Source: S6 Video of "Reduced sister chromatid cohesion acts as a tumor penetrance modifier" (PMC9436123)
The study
The authors use zebrafish and mice carrying one mutant copy of esco2, a gene needed to establish cohesion between sister chromatids, and ask how this affects chromosome segregation and tumour formation. For the imaging part, they film single cells dividing in living, anaesthetised zebrafish embryos of wild-type and heterozygous genotype.

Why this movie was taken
It is one of several example movies of mitosis in the embryo tail at 24 hours post-fertilization; this embryo is an esco2 heterozygote (esco2+/m). Injected mRNAs label DNA/chromatin green (H2A.F/Z-EGFP) and cell membranes red (CaaX-mCherry). Single panel: a cropped 3D projection of a confocal z-stack through about 40 µm of tissue (slices every 3 µm by the caption, 2 µm by the methods), 60x objective. One stack was taken every 2 min in a 2 h recording; the movie is a cropped part of it, and its exact start and end are not stated. File frames may repeat the same time point. No clock or scale bar is visible in the frames supplied.

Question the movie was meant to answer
How do the chromatin and membranes of cells in this field behave over time, and does any division differ from an ordinary one?

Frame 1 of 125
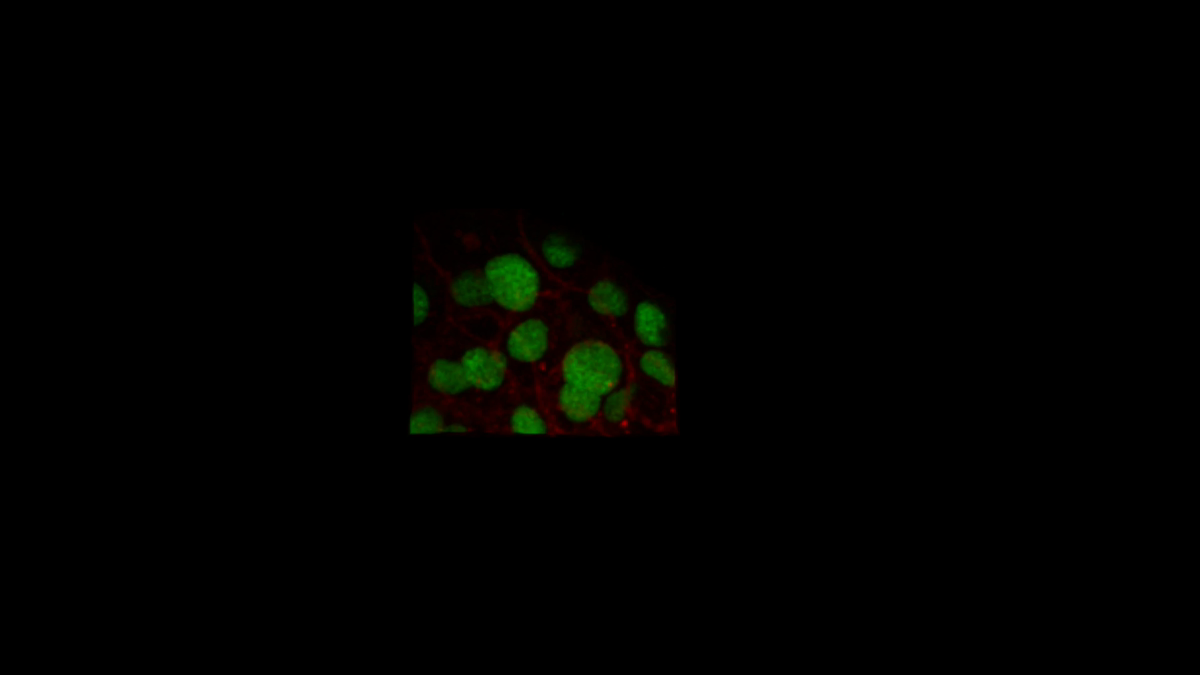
These are cells in the tail of a living one-day-old zebrafish embryo, a tissue still growing by division. H2A.F/Z-EGFP is built into nucleosomes, so it shows the chromatin itself; CaaX-mCherry is anchored to the plasma membrane by its lipid tail and outlines the cells. During S phase, Esco2 acetylates the cohesin subunit Smc3, locking cohesin rings around the new sister chromatids. That linkage lets sisters resist spindle pull and align at metaphase, until separase cuts cohesin and they part together. These cells carry one mutant esco2 copy, so the movie tests whether reduced dosage leads to visible errors such as misaligned, lagging or bridging chromatin.

At the start, every clearly visible nucleus appears to be in interphase: chromatin is finely mottled and fills smooth, rounded outlines, with no condensed threads, metaphase plate or separating sets. Two nuclei are noticeably larger than their neighbours. They may have replicated their DNA and be nearing mitosis, but a different cell type or higher ploidy could also explain their size. Touching nuclei probably lie at different depths, overlapped by the projection, and need not share a cell. The CaaX-mCherry borders are dim but form a connected network; some run straight across nuclei, such as the central one, so membranes at different depths are stacked in this view and a border must be assigned to a cell with care.

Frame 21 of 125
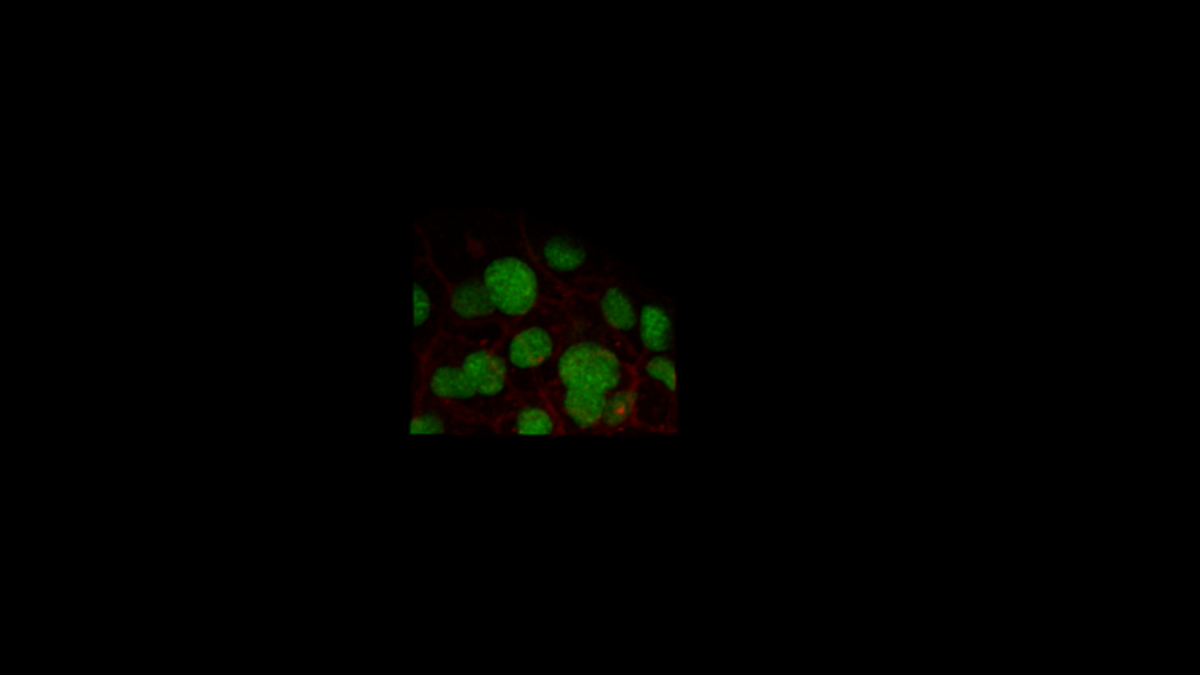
The cells remain in interphase, and none has visibly entered mitosis. The file repeats each stack for about five or six frames, so roughly 8 minutes have passed. H2A.F/Z-EGFP still fills smooth-edged nuclei, including the two large ones, whose fine chromatin texture and outlines have not clearly changed: there is no sign yet that condensin has begun compacting chromosomes. If these two cells are in G2, cohesin should already be holding their sister chromatids together, but interphase chromatin cannot reveal whether that linkage is weak.

The tissue itself is shifting gently. One nucleus near the tail's outer edge has become narrower and longer and slid along that edge, keeping about the same distance from it, probably through cell reshaping, tissue growth or a slight rotation. CaaX-mCherry-rich spots change position between time points, and one now overlies the small, dim nucleus beside the lower large one. They are probably endocytic vesicles or membrane folds, at a depth the projection cannot resolve.

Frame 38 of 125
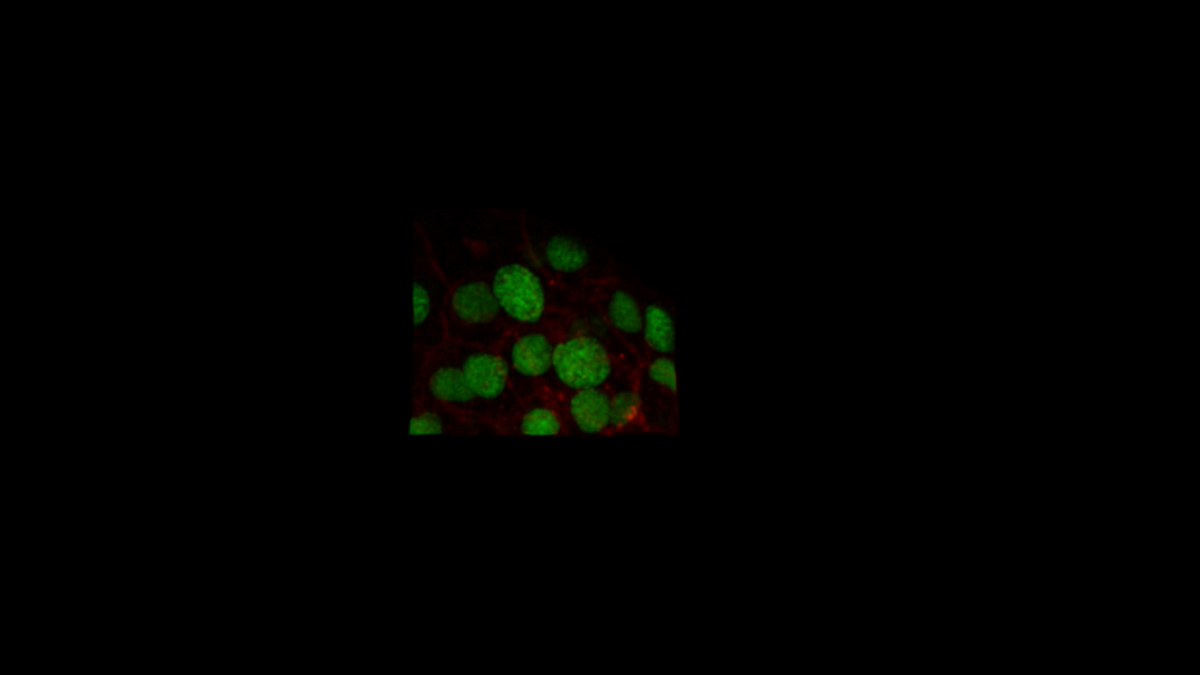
The two large nuclei are probably entering prophase, which favours the earlier reading that they were in G2. Over about 6 to 8 minutes their H2A.F/Z-EGFP signal changes from fine mottling to coarse, bright strands with darker gaps, while most neighbours stay smooth. This fits condensin II, activated by Cdk1, starting to compact replicated chromosomes. Both nuclei still have firm outlines, so their envelopes are probably intact and no spindle has reached the chromosomes. In other vertebrate cells, Wapl strips much of the arm cohesin at this stage while shugoshin protects the centromeres, so the sister linkage that Esco2 supports has yet to be tested by pulling.

The upper nucleus has become more oval. The lower one has shifted away from the nucleus beneath it, confirming that these are separate nuclei, and now shows a small bulge on the side facing the central nucleus. The bulge could be a lobe of its envelope or chromatin overlapping at another depth.

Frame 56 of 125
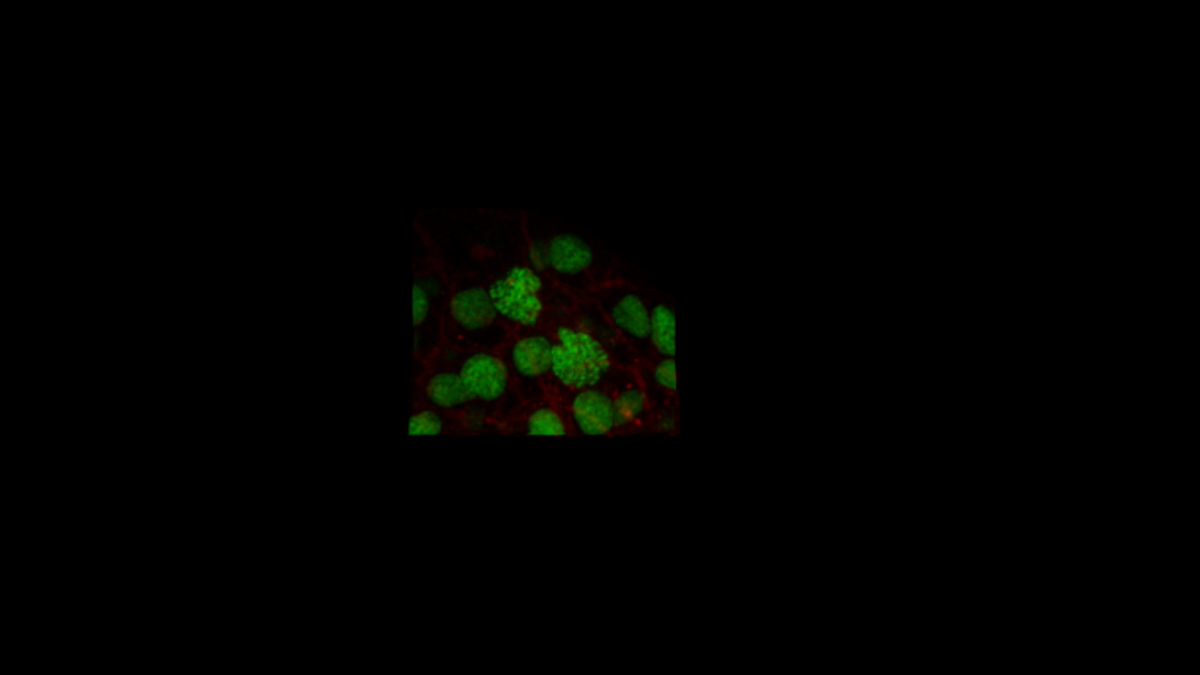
Both dividing cells have gone from prophase to probable nuclear envelope breakdown, entering prometaphase within about 6 to 8 minutes. Each nucleus first became notched on one side while the rest of its outline stayed smooth. The H2A.F/Z-EGFP strands then thickened, and their ends now project from ragged edges, as expected once the envelope no longer confines the chromosomes.

In other vertebrate cells, centrosomal microtubules and dynein indent and tear the envelope near the centrosomes, which would explain the notches. The upper nucleus now has a second indentation roughly opposite the first. CaaX-mCherry spots there, and in a hollow opposite the lower cell's notch, may be vesicles gathered around spindle poles, but no pole is labelled. The lower nucleus's earlier "bulge" was probably the shoulder of its forming notch.

The two cells remain nearly in step while their neighbours stay in interphase. Neither has formed a metaphase plate, so Esco2-dependent cohesion cannot yet be judged.

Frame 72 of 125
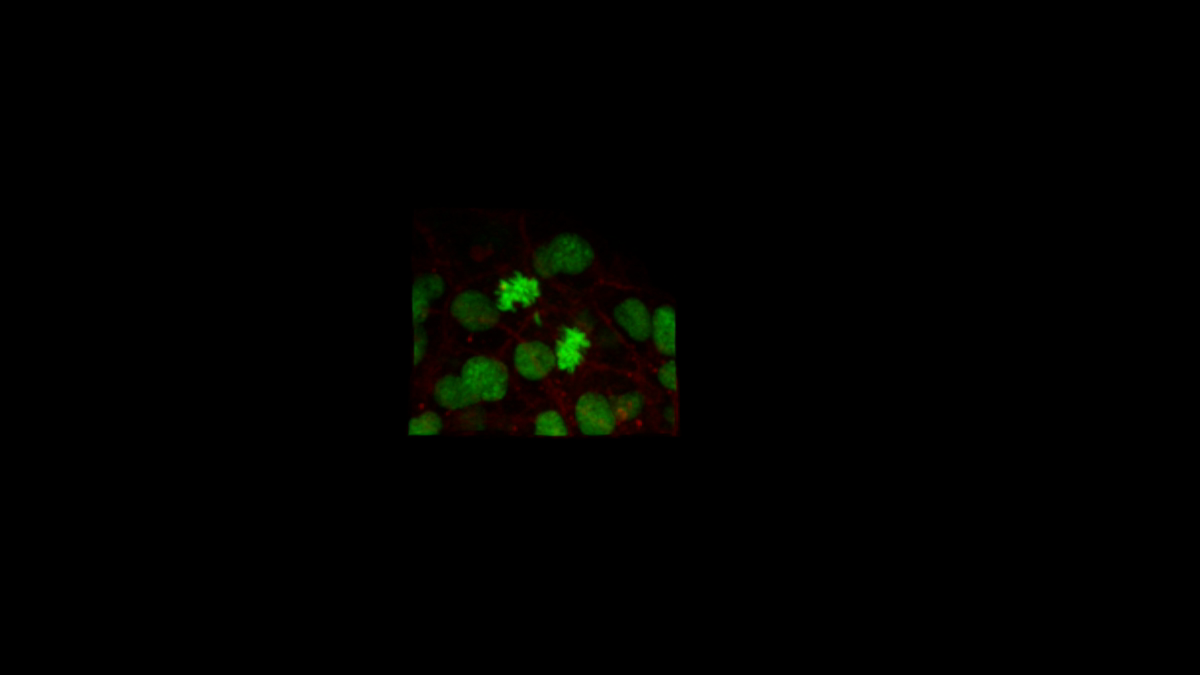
The two cells are now diverging: the lower one has nearly aligned its chromosomes, while the upper one is still hollow and irregular, and a stray piece of chromatin lies between them. Over about 6 minutes, both compacted their chromosomes into smaller, brighter masses. The lower cell passed through an open, ring-like stage before gathering a thick plate, as expected when kinetochore fibres and chromokinesins bring chromosomes to the equator.

The stray piece first appears as the tip of a lobe trailing from the upper mass beside its first notch, then as a separate short rod through the last two time points. Which cell owns it is unclear. The rod first overlaps the CaaX-mCherry border between the two cells, and now only its upper end touches that border while most of it lies on the lower cell's side; the early link to the lobe could be overlap at different depths. Its size suggests one chromosome or a few, perhaps stranded near a spindle pole. Weak Esco2-dependent cohesion could cause this by letting sisters part early and lose opposing attachments. However, ordinary prometaphase chromosomes can also linger near a pole until CENP-E carries them inward, and a broken fragment is possible. Neither cell has entered anaphase.

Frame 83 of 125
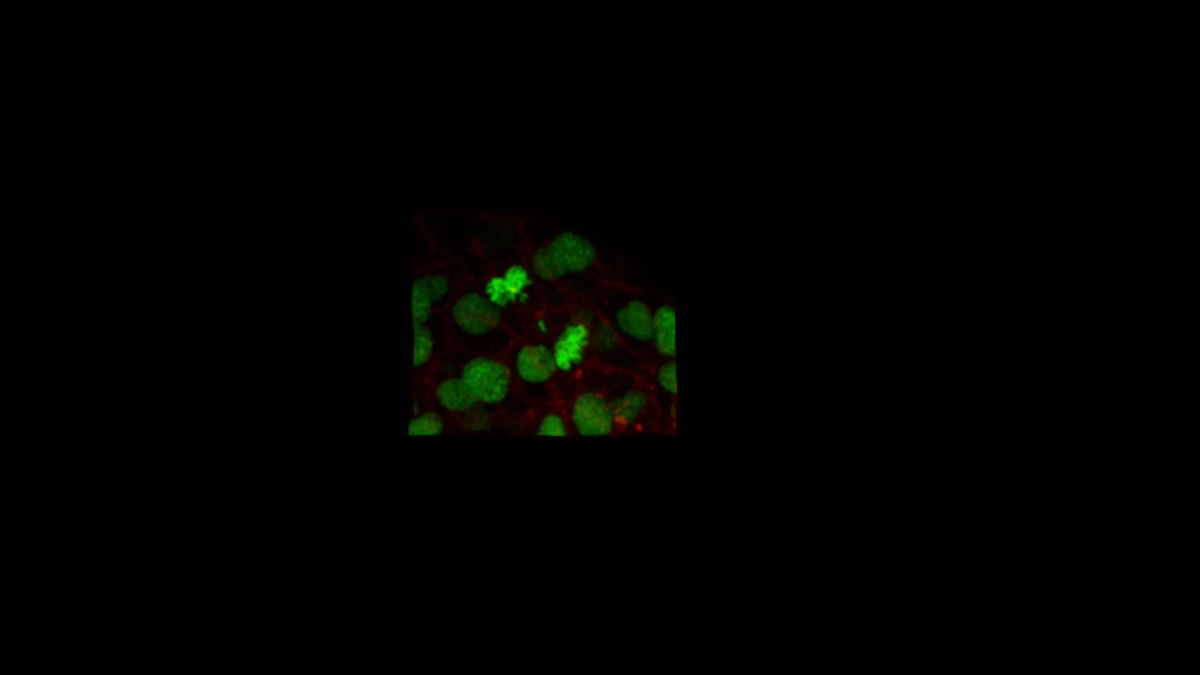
The stray rod is moving away from the upper cell and toward the lower one: over about 4 minutes its distance from the upper chromosome mass grows by about half, while its distance from the lower plate shrinks by about a fifth. The CaaX-mCherry border arches between the rod and the upper mass, so in this projection the rod lies on the lower cell's side and probably belongs to that cell, although a difference in depth is not excluded. It turns and turns back as it goes. It could be a chromosome held near the lower cell's pole, on the side facing the upper cell, or a fragment without a working kinetochore.

The upper mass has become two-lobed, and small chromosome pieces project on its rod-facing side. Its long axis lies roughly across the direction to the rod, so this is probably a notched, uneven plate rather than anaphase separation. The lower cell keeps a thick, undivided plate. Neither clearly shows separating sister sets. In other vertebrate cells, even one unattached kinetochore can keep APC/C-Cdc20, and thus separase, inhibited, so a stray chromosome could hold its cell in mitosis. About 10 minutes after envelope breakdown, neither cell is yet unusually slow: wild-type tail cells average 21 minutes from envelope breakdown to re-formation [PMC4527282].

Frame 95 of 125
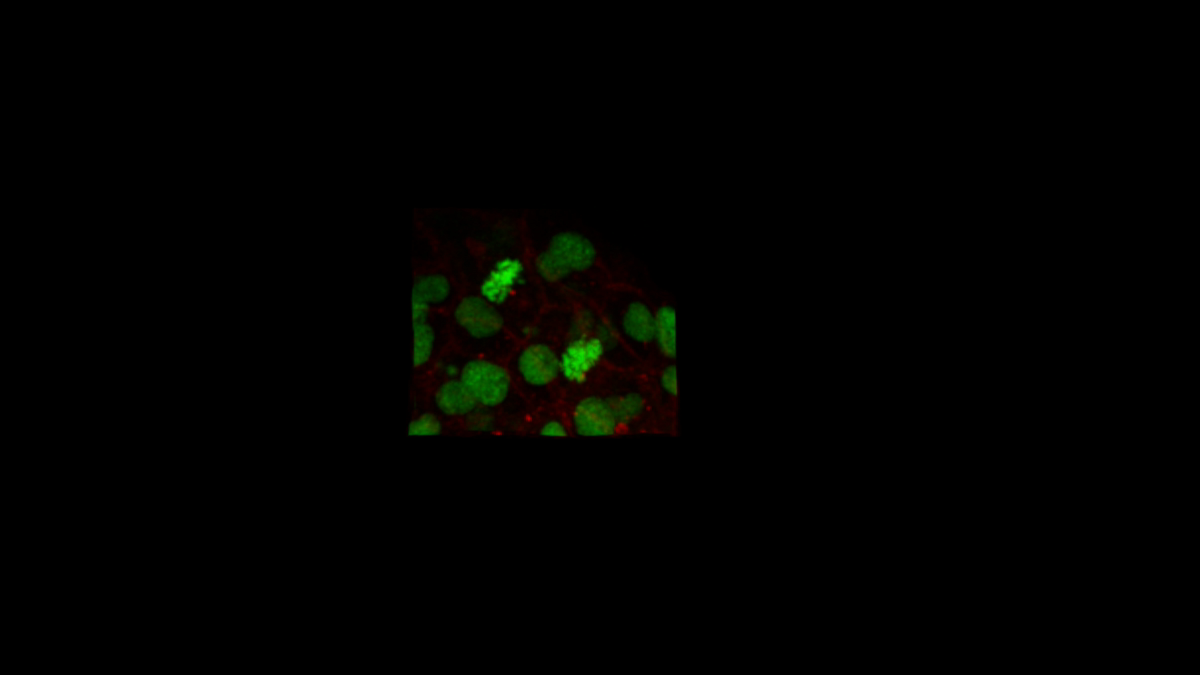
The lower cell appears to draw the stray rod in. Over about 4 minutes, a similar rod appears between the central nucleus and the lower plate, close against the plate's near face, then is no longer distinct from the plate. This fits late congression by CENP-E or a newly captured kinetochore, inside the cell whose side of the CaaX-mCherry border the rod already occupied, and argues against a fragment lacking a kinetochore. Two-minute sampling cannot prove it is the same rod, however. Nothing is left at its old site when the rod first appears beside the plate; two faint chromatin spots then show up nearby, along the border between the two cells. They are perhaps debris or chromatin coming into view from another depth.

The upper cell has closed its notch into a fairly straight, thick plate with one small piece still beside it, so it has aligned most of its chromosomes. The lower plate has sprouted chromosome arms and become broader and less orderly, by tilting, loosening or absorbing the rod. Neither cell shows separated sister sets, so anaphase has not visibly begun.

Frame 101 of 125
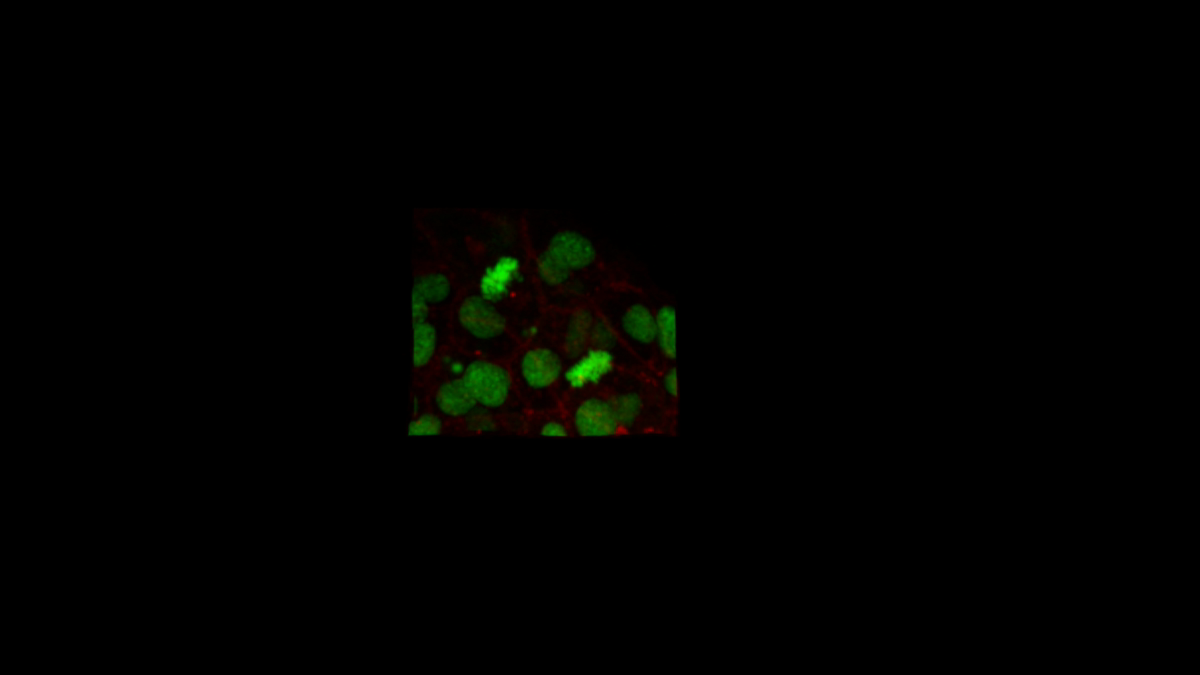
The lower cell has now reached a clear metaphase arrangement: over roughly 2 minutes its broad, loose chromosome mass has become a compact bar, with no separate rod outside it. This weakens the possibility that the plate was loosening, as would happen if sister cohesion were giving way. More likely, it took in late chromosomes and tilted closer to edge-on. The bar has also turned and moved away from the central nucleus, probably as cortical dynein pulling on astral microtubules repositioned the spindle.

The upper cell keeps a thick plate, with a small, faint chromatin piece still beside it. This could be a chromosome not yet aligned, a protruding arm or a fragment. Neither plate has split, so most sisters probably remain joined, though a few early separations would be hidden here.

The two spots near the rod's former site persist, one now brighter and rounder. They could be cell debris or micronuclei, but chromatin lost from either mitotic cell is not excluded.

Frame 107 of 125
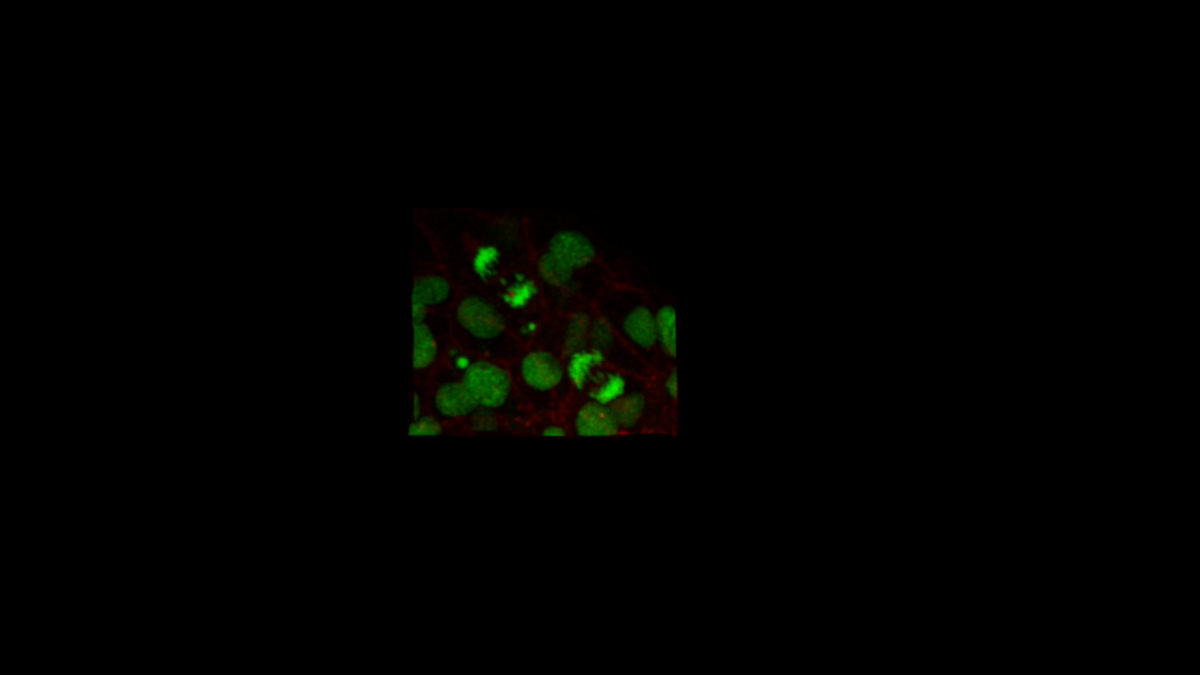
Both cells have entered anaphase within about 2 minutes: each plate has split into two sister sets that are moving apart, with ragged arms trailing toward the middle. This synchronous release fits APC/C-Cdc20 freeing separase to cut the remaining cohesin, while shortening kinetochore microtubules pull the sets poleward.

The upper cell's division is not clean. Its sets are farther apart, yet two separate chromatin pieces lag behind: one lies midway, the other beside the nearer set. The second sits where the small piece flanked the plate before, so that set has probably moved past it. A chromatid attached to both poles (merotelic) could lag this way without holding the checkpoint; a sister that lost cohesion early or an acentric fragment are alternatives. Either could follow from reduced Esco2, but this movie cannot establish the cause.

In the lower cell, faint chromatin spans part of the gap, perhaps long arms, a laggard or a thin bridge. The round spots elsewhere persist, brighter, and predate both separations, so this anaphase did not produce them.

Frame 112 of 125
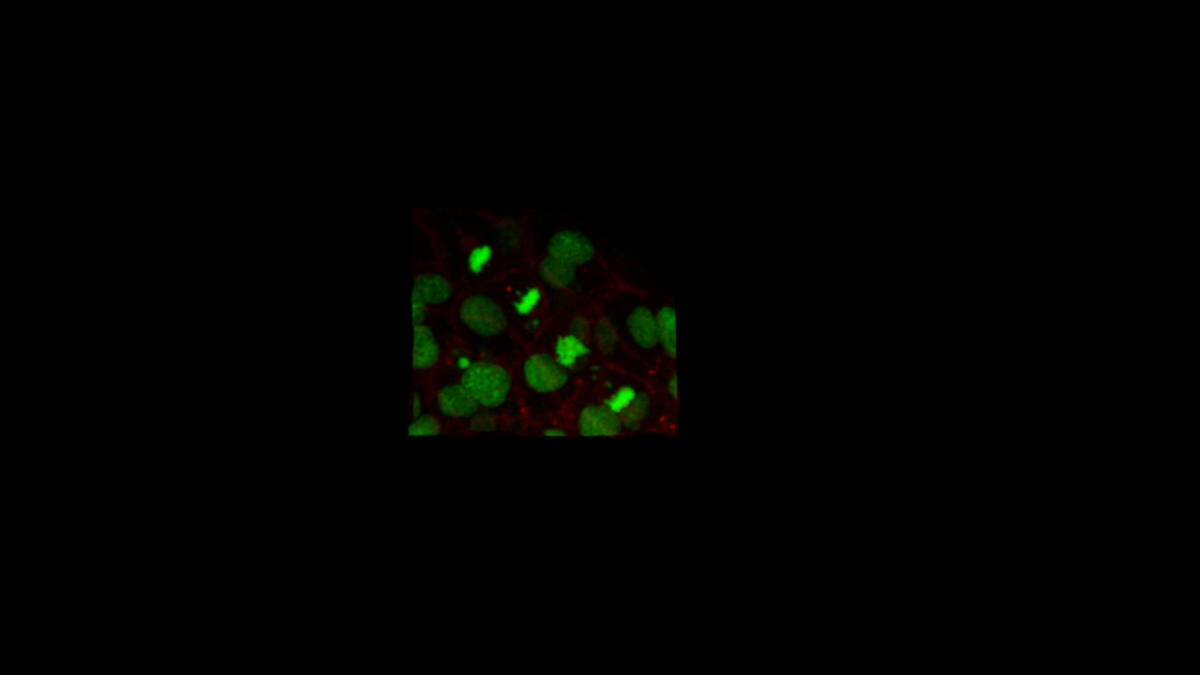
The lower cell now shows clear lagging chromatin: within about 2 minutes its sister sets have moved to nearly twice their earlier separation, and the faint chromatin between them has resolved into three separate small pieces. This favours lagging chromatids or fragments over long arms or one continuous bridge, though a bridge that snapped or is too thin to see is possible. Merotelic attachment, early loss of Esco2-dependent cohesion or broken DNA could each leave chromatin behind. The late-arriving rod may be among the pieces, but it cannot be traced. One set is a compact bar; its ragged, broader sister has probably tilted toward face-on.

The upper cell is recovering better. Its sets are farther apart and compact, and only one small, faint piece remains distinct, on the midzone side of the nearer set; the other has probably rejoined or lies out of view. Antiparallel microtubule sliding and cortical dynein probably drive the wide separation in both cells.

Cytokinesis has probably begun. In the upper cell a CaaX-mCherry line now runs between the sister sets from one side border to the other, where only part of such a line showed 2 minutes before. In the lower cell membrane reaches inward from both sides, with a gap still open between. Both patterns fit an actomyosin ring pulling the membrane in at the midzone.

